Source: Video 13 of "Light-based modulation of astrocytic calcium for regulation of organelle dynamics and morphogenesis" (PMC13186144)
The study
The authors use short mercury lamp exposures to change calcium activity in cultured primary astrocytes (rat cortical cultures), and film calcium together with labelled organelles in the cell processes.

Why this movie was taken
It is one of a series pairing the calcium probe with different organelle markers under the same light protocol. The astrocyte expresses GCaMP6f (green, brighter when calcium rises) and, according to the caption, a PEX3 peroxisome marker (magenta; probably PEX3-mCherry). The treatment is the 4-s low-power lamp exposure (7.3–9 mW, GFP filter) used to evoke local calcium signals. Single panel, Airyscan Fast imaging, one frame every 0.5 s; the printed clock runs from 27 to 85 s. Scale bar 5 µm. Unsure: the frames do not mark when the lamp was on, and no label confirms the organelle; the identification rests on the caption and file number.

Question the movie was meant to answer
How do the labelled organelles behave over time, and is there any relation between their movement and the calcium signal?

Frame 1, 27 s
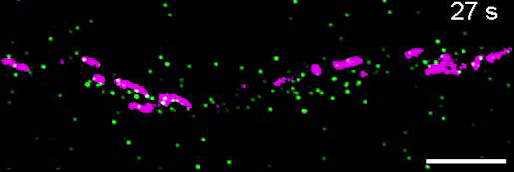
The astrocyte process carries organelles along a narrow cytoplasmic corridor, where microtubule motors normally move them in short runs between long pauses. Calcium can enter this space through the plasma membrane or be released from the endoplasmic reticulum. In other cells, raised calcium stops mitochondria through the motor adaptor Miro (PMC2670979). A Miro pool also sits on peroxisomes, yet cells lacking Miro still show fast peroxisome runs (PMC6284566), so a calcium stop cannot be assumed here.

At 27 s calcium is probably low along the whole stretch: GCaMP6f, a cytosolic probe, does not fill the process and gives only sparse spots. They are still several times denser in the process than outside it, so most probably report resting probe in the cell, with some detector noise. White overlaps on organelles do not yet show calcium at their surface.

The labelled organelles line up end to end with the process, consistent with attachment to microtubule tracks, and cluster at one end. Many are rods about 1–2 µm long. Peroxisomes can elongate, a step driven by PEX11β in mammalian cells (PMC5888202), but these shapes would also suit mitochondria, so I take the PEX3 identity from the caption. One frame cannot show motion, nor whether the lamp has already fired.

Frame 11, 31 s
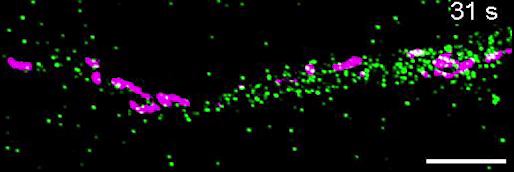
A calcium rise starts at the cluster end of the astrocyte process and sweeps toward the bend. GCaMP6f stays at its sparse baseline until 30 s. In the first half-second of 31 s it rises only around the organelle cluster, and half a second later it fills the process up to the bend, thinning along the way. That order shows the direction, although the signal could have begun beyond the imaged end. The stretch beyond the bend has not yet responded. Release from the endoplasmic reticulum through IP3 receptors, entry through the plasma membrane, or both could produce this. Companion recordings in this study lose their lamp-evoked signals when IP3 receptors are deleted, so release is likelier if the lamp evoked this one.

Spots outside the process change little. Overlap on the organelles now mostly reflects cytosolic probe around them.

Most organelles stay near their places, with only submicron shifts. The cluster reshapes, briefly linking with a neighbouring rod at 29 s, but this began before the calcium rise, so calcium did not start it. Whether calcium alters movement remains untested here.

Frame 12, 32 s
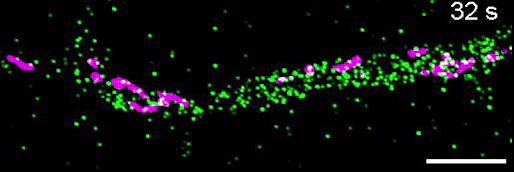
The calcium rise passes the bend of the astrocyte process and reaches the paired organelles in the stretch beyond. GCaMP6f signal, which thinned out at the bend at 31 s, now surrounds the long rods and the pair, while the middle stretch fills in and the earlier gradient flattens. Since the first rise at the cluster the front has crossed roughly 20 µm in 1 s, in the direction already seen. Buffered calcium spreading passively would probably be slower over that distance, which favours regenerative release from the endoplasmic reticulum through IP3 receptors, where calcium helps open neighbouring channels. Calcium entry rising later beyond the bend would look similar. Signal near the farthest rod stays sparse.

The organelles neither stop nor set off together. The cluster shows an open ring, with submicron shifts like those before the rise, while most rods keep their places. One rod beside the cluster loses most of its GCaMP6f overlap although calcium around it stays high, so such overlap is probably sparse-signal flicker, not calcium at its membrane.

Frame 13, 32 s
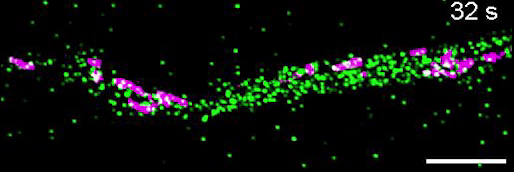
Calcium keeps building in the middle of the astrocyte process while staying high beside the organelle cluster, so the rise is widening rather than passing through as a narrow pulse. Half a second on, GCaMP6f fills the stretch up to the bend more densely and continuously, with no clear fall behind. Continued release from the endoplasmic reticulum, calcium entry, or diffusion from the earlier high-calcium region could all do this.

Beyond the bend the signal is patchy: slightly denser around the pair of short organelles, thinner beside the longer rods. The advance there has probably slowed, though sparse-signal flicker could look the same.

Most organelles hold their places despite higher calcium. One small fragment in the middle stretch is replaced by a faint strand nearly 1 µm closer to the neighbouring organelle. That could be a fast motor-driven step or a thin tubule coming into view. Either way, calcium has not visibly stopped or started movement across the population.

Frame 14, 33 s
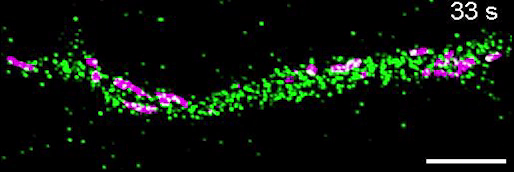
Calcium is now rising in the far stretch of the astrocyte process, so the spread beyond the bend has continued rather than stalled, as I suggested in the last note. GCaMP6f thickens below the two long rods and fills in for about 2 µm past the pair of short organelles, towards the farthest rod. The middle stretch and the region beside the cluster stay high, so calcium is still being supplied faster than pumps remove it. Release relayed along the endoplasmic reticulum would fit, but so would diffusion or delayed local entry.

One of the paired organelles now has GCaMP6f around its rim and little over its centre. Cytosolic probe excluded from the organelle could look like this, but one sparse frame cannot show a calcium microdomain.

The rods and the pair hold their places as calcium rises around them. The middle fragment reappears near its earlier position, so last frame's apparent 1 µm step was probably visibility flicker, not transport.

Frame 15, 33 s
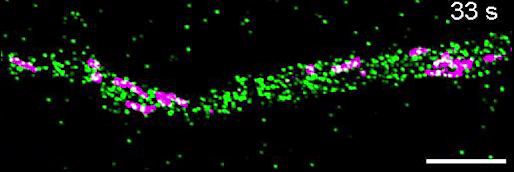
Calcium has stopped building in the middle of the astrocyte process and may be starting to fall, while it is still rising at the farthest rod. In the middle, and beside the long organelle nearer the cluster, GCaMP6f breaks from a nearly continuous fill into sparser, smaller spots, though the process keeps its outline and still stands well above baseline. Pumps returning calcium to the endoplasmic reticulum or out of the cell, probably with less release, could now be matching or outpacing supply there. One half-second step in such a sparse signal could also be flicker, so the peak needs later frames to confirm it.

Beyond the bend, calcium stays raised between the long rods and around the paired organelles, and GCaMP6f now also surrounds the farthest rod. The rise has therefore crossed the whole imaged stretch, about 30 µm in roughly 2 s.

The rim of GCaMP6f on one paired organelle has not persisted, which favours flicker over exclusion of the probe. The rods, the pair and the small organelle beside the middle rod hold their places, and the cluster shifts only slightly, so organelle movement shows no visible response as the calcium rise levels off.

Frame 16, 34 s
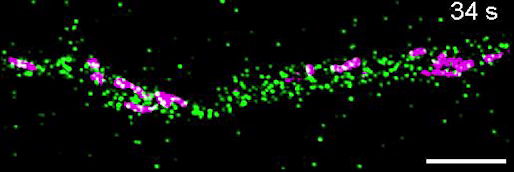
Calcium is now falling first where it rose first: around the astrocyte's organelle cluster and through the middle of the process. GCaMP6f near the cluster drops to less than half its peak, and the middle thins for a second half-second step from a dense fill to separated spots, which supports the peak suggested in the last note. Pumps in the endoplasmic reticulum and plasma membrane are probably removing calcium faster than release or entry supplies it. Because the probe itself takes time to dim, calcium may have started down slightly earlier.

Beyond the bend the signal holds: it stays high around the long rods and near the farthest rod, and only begins to thin around the paired organelles. The region reached last is therefore recovering later, as expected if each stretch releases calcium for a limited time after the front arrives.

A faint strand about 1 µm long appears beside the small organelle in the middle stretch, probably a thin organelle coming into view again. The established rods and pair stay put, so falling calcium has not visibly released them into motion.

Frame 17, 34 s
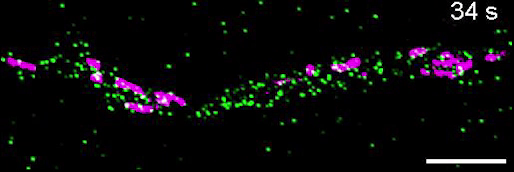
Calcium keeps falling along the whole imaged astrocyte process, and the decline now includes the stretch beyond the bend. GCaMP6f thins for a third half-second step, while the sparse spots outside the process show no comparable collapse, so calcium clearance explains this better than an overall loss of signal. Pumps in the endoplasmic reticulum and plasma membrane are probably outpacing any remaining release or entry.

The region around the organelle cluster, the first to rise, is now close to its sparse baseline. The middle stretch and the long rods and pair beyond the bend still hold about twice their resting signal. The farthest rod, reached last, loses most of its signal in this single step. The fall thus begins at the cluster but catches up along the process within about half a second, much faster than the rise spread, so calcium stays high for a shorter time at the far end.

The rods and the pair stay in place. The cluster's lower strand breaks up, but similar reshaping preceded the calcium rise, so it cannot be assigned to falling calcium.

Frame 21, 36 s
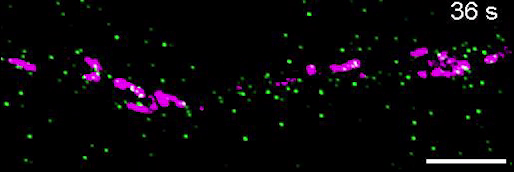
The astrocyte process has cleared its calcium rise. GCaMP6f drops fastest in the first half-second, when the remaining fill breaks up, then declines slowly to the sparse spots seen before the rise, still several times denser than outside the cell. Falling calcium slows its own removal by pumps, and the probe releases calcium with some lag, so a fast-then-slow decline is expected. The whole event lasted about 5 s, so it looks like a brief, self-limiting transient.

Only the start of recovery followed the order of the rise: the cluster fell first, and the rest followed almost together. The onset therefore travelled as a wave, whereas the end was close to simultaneous. Release switching off along the whole process, with pumps working everywhere, would give this pattern.

The rods keep their places through the recovery, and the paired organelles and cluster only reshape by submicron amounts, as before. The faint middle strand keeps reappearing within about 0.5 µm, which favours a thin, real organelle at the detection limit. Organelle movement still shows no clear link to this transient.

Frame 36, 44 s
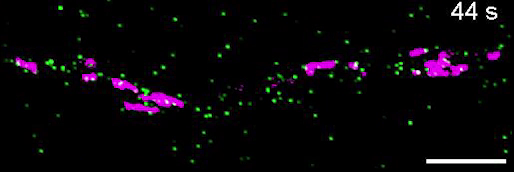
Two astrocyte organelles make directed moves once calcium is low again. The farthest rod goes first: from about 37 s it travels 1.2 µm toward the bend by 39 s, then drifts back most of the way by 41 s, suggesting tethering or opposing motors. The rod nearest the cluster holds its place until about 41 s. By 42 s it has stretched from about 2 to 2.6 µm, its leading end advancing about 1 µm away from the cluster, and by 43 s it joins the small round organelle. A gap opens behind it at the same time, leaving a short piece near its old trailing end. About 1 µm in 1 s suits a microtubule motor pulling one end while the other is held, followed by scission or thinning of the link. The meeting could be contact or fusion; fusion would be more typical of mitochondria than of mammalian peroxisomes.

GCaMP6f varies only as scattered spots, with no second fill. The farthest rod sets off within about a second or two of calcium clearing, which would fit release from calcium inhibition. But it had already crept slowly the same way before and during the transient, and other rods wait several seconds more, so this remains a guess.

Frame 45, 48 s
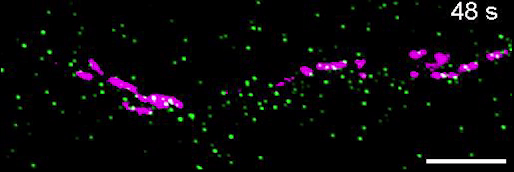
An organelle leaves the imaged stretch of the astrocyte process while calcium stays near baseline. The farthest rod backs about 1 µm away from the organelle cluster by 45 s, returns partway by 46 s, then retreats again and is out of view within the second labelled 47 s. That last step is at least 1 µm in about half a second. Stop-and-reverse travel along the process suits opposing microtubule motors, probably with dynein or kinesin finally winning.

The rod nearest the cluster stays joined to its small neighbour until 46 s and parts from it at 47 s, moving slightly back toward the cluster, so their meeting was probably contact rather than lasting fusion. The gap to its trailing tip, open since 43 s, narrows at times but persists. This suggests pulling followed by fission, though a link too thin to detect may remain. The cluster also loosens into distinct pieces.

GCaMP6f thickens for one frame in the second half of 44 s, both beyond the bend and near the cluster, and is nearly back to baseline by 45 s. Spots outside the process do not change, so it may be a very small calcium rise, about a tenth of the earlier one. The farthest rod was already retreating, so it did not start that move.

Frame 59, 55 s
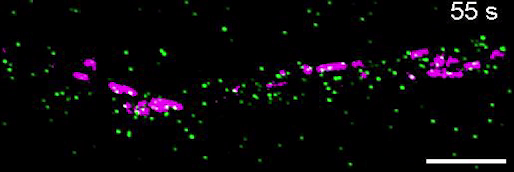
The astrocyte's organelles go back to mostly holding position while calcium stays near baseline, so the earlier displacements were isolated runs. GCaMP6f spots remain several times denser in the process than outside but form no second fill, so the local changes here need no calcium rise.

Beyond the bend, the two long rods touch end to end at 48 s, and a gap opens between them by 49 s and largely remains. They shift little, so this looks more like an end retracting or a thin contact parting than transport, and touching need not have meant fusion. The organelle beneath them turns from a strand into small pieces, briefly abutting the rod at 52 s. Its weak, changing signal suits a thin tubule reshaping or moving through the focal plane, so fragmentation is unproven.

The rod nearest the cluster joins its small neighbour again from 53 to 54 s and then parts from it. Its trailing tip stays separate across a gap of a few tenths of a micron, so the fission reading still stands, while repeated joining and parting with the neighbour favours contact over fusion. The cluster's lower pieces also join and part without leaving, which suggests tethered organelles jostling rather than travelling.

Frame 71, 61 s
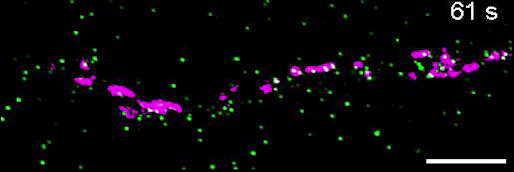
The astrocyte pulls a rod away from its trailing tip while calcium stays near baseline. The rod nearest the cluster and its small neighbour join again at 56–57 s and part, and both end up about 0.7 µm closer to the bend, the rod moving mostly after 59 s. The trailing pieces stay behind, and the gap widens from about 0.3 to more than 1 µm. The rod and its old tip are therefore not tightly held together, which strengthens the fission reading. A motor pulling the rod and neighbour along a shared track would fit; so would drag from a common tether.

The cluster keeps remodelling in place: its lower strand links on and off with the outer rod from 56 to 58 s and separates by 59 s, like the contact seen before the transient. Repeated touching and parting favours contact over lasting fusion. Beyond the bend, the larger rod extends about 0.6 µm back toward its neighbour, almost closing their gap.

GCaMP6f shows only scattered spots, with no second fill, so none of this needs a fresh calcium rise.

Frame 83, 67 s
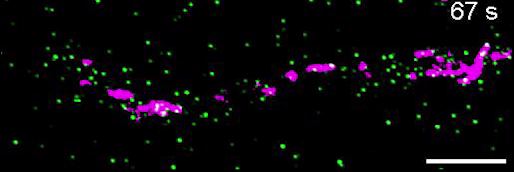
A long organelle travels rapidly into the astrocyte's organelle cluster while calcium stays near baseline. A strand appears just outside the cluster at 65 s, at the end away from the bend. By 66 s it is a curved tubule about 4 µm long, its leading end advanced about 2 µm to meet the cluster's outer rod. By 67 s its far end has drawn in more than 1 µm, while its front curves under the outer rod and presses on along the cluster's lower edge. Inward travel fits this order better than a tubule growing out of the cluster. About 2 µm/s suits a microtubule motor. The part at the cluster looks thicker, probably because traveller and outer rod overlap; no stall is visible.

Whether it fuses with or only abuts the cluster is unresolved. A tubule this long is not typical of resting round peroxisomes, but rods and tubules of similar length appear in this study's companion peroxisome recording, and motor pulling through Miro can elongate peroxisomes in other cells (PMC5888202). The shape therefore does not argue strongly against the marker.

Rods elsewhere mostly stay put and GCaMP6f shows no second fill, so this fast transport needs no process-wide calcium cue.

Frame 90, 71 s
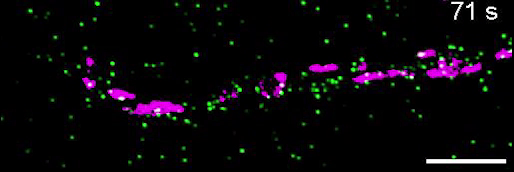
The long organelle runs straight through the astrocyte's cluster and carries on toward the bend, so transport barely pauses at this crowded site. Its tail draws into the cluster by 68 s, a tubule emerges from the opposite end by 69 s, and by 71 s it has passed the trailing pieces left by the rod. The front covers about 4.5 µm in 2.5 s, near 2 µm/s, as on the way in, and the tail detaches by the second labelled 70 s. One motor-driven run along a shared track fits best. The emerging tubule is nearly as long and the cluster keeps its layout, which favours passing by over lasting fusion, though brief exchange of contents cannot be excluded.

Closer to the bend, the rod's small neighbour shifts about 0.6 µm away from it and meets the middle organelle, while the rod stays put. GCaMP6f remains scattered, so this long run needs no process-wide calcium rise.

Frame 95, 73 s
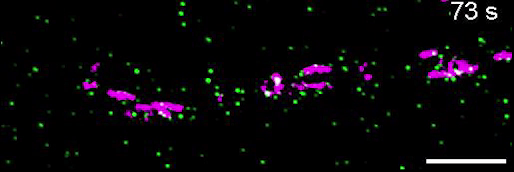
The long organelle keeps running along the astrocyte process toward the bend and draws level with the stationary rod, so that rod does not block its route. Its front advances nearly 4 µm in 2.5 s, about 1.5 µm/s and somewhat slower than before, and now lies close to the middle organelle. This fits the same motor-driven run along microtubules. The rod shifts by only about 0.3 µm and a gap separates the two throughout, so they pass on parallel paths without visible fusion.

The traveller shortens from nearly 4 to about 2.5 µm as its tail advances faster than its front. A small piece lies behind it by the second labelled 72 s and stays there. It sits where one of the trailing pieces left by the rod had been before the traveller passed over it, so it is most simply that piece uncovered, not a tip shed by fission. Recoil or a faint end could account for the shortening.

GCaMP6f stays scattered with no second fill, so calcium does not visibly accompany this run.

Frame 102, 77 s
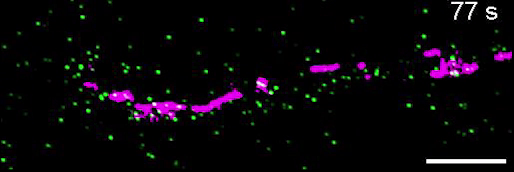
The long organelle completes its run to the astrocyte process's bend and halts at the long rods just beyond it, without a calcium rise. Its front covers about 6 µm in roughly 3.5 s, near 2 µm/s, so the slowing I noted did not last. By 74 s it overlaps the middle organelle, then emerges on the far side as a tubule and parts from it by 76 s. It touches the nearest rod later in 76 s but is separate at 77 s, its tail unmoved over that step. Motors may be stalling against a crowded or tethered site; a brief pause is equally possible.

The traveller lengthens again to over 3 µm, so its earlier shortening needs no shed tip.

After the pass, the middle organelle becomes more compact and shifts nearly 1 µm the same way, perhaps dragged by transient contact or moved by its own motors. Lost lower pieces could have joined the traveller or faded. GCaMP6f forms no second fill, so this long run again needs no process-wide calcium signal.

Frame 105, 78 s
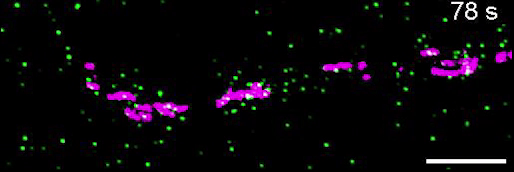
The long organelle reverses from the astrocyte's bend and heads back toward the cluster while calcium stays near baseline. The end that led its inward run withdraws about 1.5 µm over 1.5 s, and its other end reaches the middle organelle by the first 78 s frame. So the halt in my last note was a brief turnaround, not lasting capture by the long rods. Near 1 µm/s, the return is about half the inward speed but does not slow down, so opposing motors taking over fits better than elastic recoil. The traveller and middle organelle now overlap; their earlier clean parting makes contact likelier than fusion.

Within the last half-second, the rod nearest the cluster also jumps about 0.8 µm back toward its trailing pieces, which stay put. The traveller is over 3 µm away, so it does not push the rod; a separate motor run or a tether is probable.

GCaMP6f spots look slightly denser around the traveller, but only at flicker level, so calcium shows no clear part in either reversal.

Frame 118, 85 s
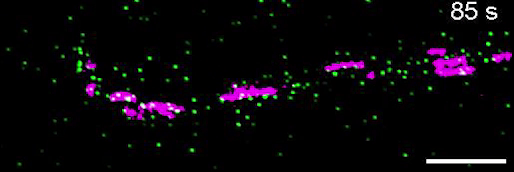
The astrocyte's long organelle stops running and stays with the middle organelle for about 7 s, while calcium remains near baseline. The two form one forked body by 81 s and a more compact one of about 3.5 µm by 85 s. This contact has outlasted the earlier pass, so tethering or fusion is now more plausible, though overlap at this resolution proves neither.

The rod nearest the cluster almost touches its upper trailing piece at 80 s, stands apart from it again at 81 s and becomes continuous with it only in the last second, its other end barely moving. Refusion, renewed contact or a faint link all fit, so the earlier parting need not have been a lasting fission. The cluster draws its strands together into a dense body by 83 s and stays compact, perhaps through tethers or local motor pulling.

GCaMP6f remains scattered, denser in the process than outside but without a second fill. The movie ends with one clear calcium transient and no visible arrest of organelles during it. The long fast run came about 30 s later, so a causal link is unsupported, though one process with no lamp mark cannot exclude a delayed effect.

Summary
The astrocyte process is a narrow corridor where calcium comes from the endoplasmic reticulum or across the membrane and is cleared by pumps, while organelles probably travel on microtubules. Calcium stays low until 30 s. GCaMP6f then rises at the organelle cluster at 31 s, sweeps about 30 µm past the bend to the farthest rod in roughly 2 s, peaks near 33 s and is back to baseline by about 36 s. Recovery starts at the cluster, but the rest follows within about half a second. No second fill follows, only a one-frame brightening at 44 s, about a tenth as large.

During the transient the organelles mostly hold their places, shifting by submicron amounts as before it. Later, at low calcium, individual organelles move. The farthest rod advances about 1.2 µm at 37–39 s, drifts back and leaves view by 47 s. Another rod stretches and advances about 1 µm at 41–43 s, leaving a trailing piece. From 65 to 77 s a long tubule enters, passes the cluster, a stationary rod and the middle organelle, and reaches the bend at near 2 µm/s. It reverses by 78 s and is still with the middle organelle at 85 s. Motors pulling on partly tethered organelles would explain this mixture.

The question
The movie answers this partly. It describes behaviour well: long pauses and local reshaping, with rare directed runs (37–47 s and 65–78 s). Rare runs are usual for peroxisomes: in other mammalian cells only about 5% move fast at a time (PMC5888202). It shows no clear relation between movement and calcium. Organelles neither stop nor start together as calcium rises (31–33 s) or clears (33–36 s), and the fastest run begins about 30 s later at baseline GCaMP6f. The farthest rod does set off a second or two after calcium clears, but it was already creeping that way. Only about 3 s precede the rise and no long run was under way during it, so calcium-induced arrest was hardly tested. One process, one transient and no lamp mark cannot exclude a delayed or direct light effect, and the sparse probe signal could hide calcium microdomains at organelles.

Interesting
1. The travelling organelle is a tubule about 4 µm long, moving near 2 µm/s and reversing at about half that speed. The organelles here match those in the study's companion peroxisome recording in length (median about 1.2 µm, one in ten over 3 µm), which supports the caption, but a mitochondrion is not excluded. The motion is clear; the identity is less so. Co-label with a peroxisomal matrix marker and a mitochondrial dye, then inhibit kinesin or dynein separately.

2. The traveller passes the cluster and a rod, and leaves the middle organelle on its first pass, but stays with it after reversing. Another rod repeatedly joins and parts from its small neighbour, and reaches its old trailing piece again only at the end. Selective tethering, fusion or hidden thin links are possible, and I am unsure which. Photoactivating a matrix marker in one partner would show whether contents mix.

3. The calcium rise travels at roughly 15–20 µm/s, yet ends almost together, so the far end stays high for about 1.5 s against nearly 3 s at the cluster. Regenerative release that shuts off along the whole process is plausible; staggered entry is an alternative. The study's companion movies, in which lamp-evoked signals are lost without IP3 receptors, favour release. I am fairly sure of the spread and less sure why the end is synchronous. Recording several such events with lamp times, with and without external calcium, would separate these.

